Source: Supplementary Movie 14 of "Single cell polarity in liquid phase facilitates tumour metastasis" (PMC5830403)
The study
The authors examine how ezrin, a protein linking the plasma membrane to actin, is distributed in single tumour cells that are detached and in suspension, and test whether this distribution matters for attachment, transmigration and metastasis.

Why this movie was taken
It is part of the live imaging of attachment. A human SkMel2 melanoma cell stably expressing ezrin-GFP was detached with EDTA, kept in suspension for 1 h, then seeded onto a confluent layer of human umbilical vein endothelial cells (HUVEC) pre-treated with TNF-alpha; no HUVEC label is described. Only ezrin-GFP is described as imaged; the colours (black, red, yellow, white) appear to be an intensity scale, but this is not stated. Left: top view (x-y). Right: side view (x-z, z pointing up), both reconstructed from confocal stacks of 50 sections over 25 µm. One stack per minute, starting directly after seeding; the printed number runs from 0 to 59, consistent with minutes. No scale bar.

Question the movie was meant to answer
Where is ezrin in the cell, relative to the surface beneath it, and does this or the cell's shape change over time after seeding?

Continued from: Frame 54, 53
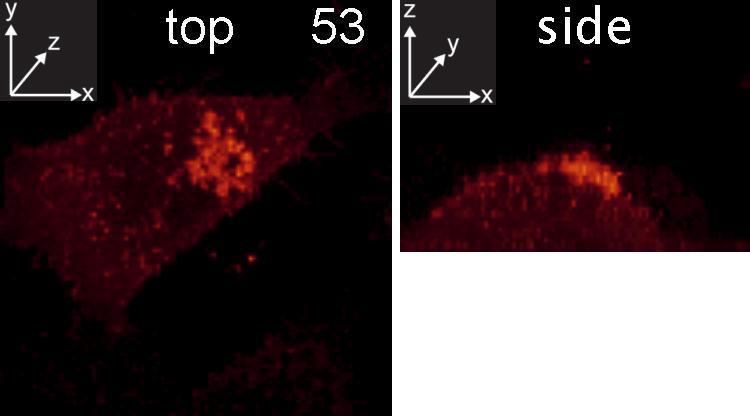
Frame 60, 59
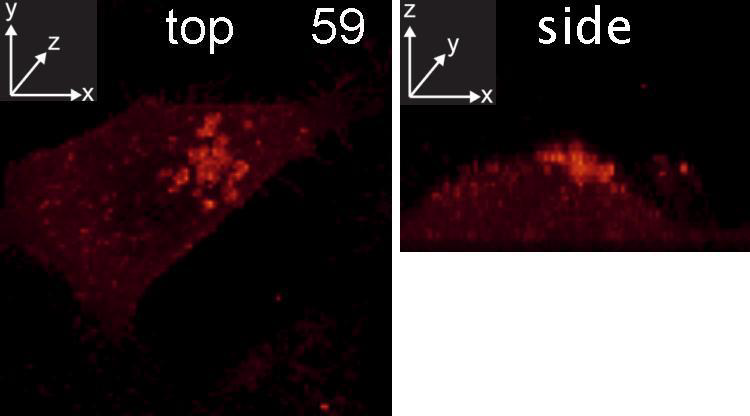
The melanoma cell is now firmly spread, and its ezrin cap breaks from a lacy network into separate clumps and short branches with wider gaps. The cap covers a similar area, so ezrin-rich membrane folds are probably coming apart or being lost locally rather than flowing outward; bleaching could dim them but would not open the gaps.

Flattening has stalled. The apex ends slightly higher, but the bright layer at the cell's base rises by a similar amount, so focus drift is the likely cause. That also brings more of the underside into the stack, and it shows only weak ezrin-GFP, strengthening the view that ezrin is not enriched at the presumed endothelial contact. The third corner broadens over the last two minutes from a point into a blunt, ragged foot between inward-curving edges, as expected of a growing adhesion under tension.

Within this hour, the cell attached and spread with its ezrin pole on the upper surface, and the pole broke up only afterwards; causation remains untested here.

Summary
Ezrin links plasma membrane to cortical actin, and this melanoma cell arrives with its ezrin-GFP already gathered in one cap, a polarity probably set in suspension. From clock 0 to 11 the tall, round cell slides and turns on weak or absent bonds, its cap low on one flank; a dimmer neighbour starts spreading at about clock 5. From clock 11 to 15 the cap climbs to the upper third while the cell's base broadens. Rolling of the whole cell or cortical flow over an already bonding base could both do this. A faint lobe at clock 17 becomes a spreading sheet by clock 20–23. A second front opens about clock 25 and a third corner about clock 48, so the cell flattens into a three-cornered form, as expected of an actomyosin cortex pulling between adhesions. The cap loses about half its signal as it climbs, with almost no saturated core left by clock 15, then keeps a steady total until about clock 38. It then breaks up, and is separate clumps on the upper surface at clock 59.

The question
The movie answers this partly: clearly for shape and ezrin's height in this cell, less so for its relation to the endothelium. Ezrin begins in a cap low on one flank, near the presumed surface (clock 0, 5), is somewhat raised by clock 11, and lies near the apex, facing away, by clock 15–23. It remains on the upper surface as fragments at clock 59, without visible enrichment underneath. The cell changes from a rounded body to a spread, angular one. The unlabelled HUVEC and truncated stack floor leave the true contact unseen. One cell cannot show that this sequence is typical or that ezrin's position controls attachment; a companion cell on plastic also moves its pole to the top, but another keeps its pole low for over 26 minutes.

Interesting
1. The cap turns away from the surface while the base is broadening (clock 11–17), before the first sheet. Attachment may itself drive the pole upward by cortical flow: on plastic the pole moves over a base that stays in place, and here the cap slides over a still body at clock 19–20. Endothelial and several other cell types form an actin- and moesin-rich bud on top while spreading (PMC3426669). Simple rolling is not excluded at clock 11–15. The timing is fairly clear, the cause a guess. Track beads on the cortex beside the cap, with and without myosin II inhibition.

2. The first sheet is ezrin-poor yet extends on the cap's side (clock 17–23). Cap polarity might bias protrusion, or the body might simply touch there first. Confidence is low from one cell. Image F-actin and a membrane marker in many cells, comparing cap and protrusion angles.

3. The cap fragments largely in place (clock 38–59), while the cell is still spreading; the endothelial bud likewise disappears at full flattening (PMC3426669). Folded membrane may unfold as a reserve for spreading, or ezrin may detach locally. The cell body hardly dims, so bleaching is a minor cause. The earlier loss during the climb is less certain, since weaker detection higher in the stack could add to it. Combine membrane imaging, FRAP, phospho-ezrin staining and electron microscopy.

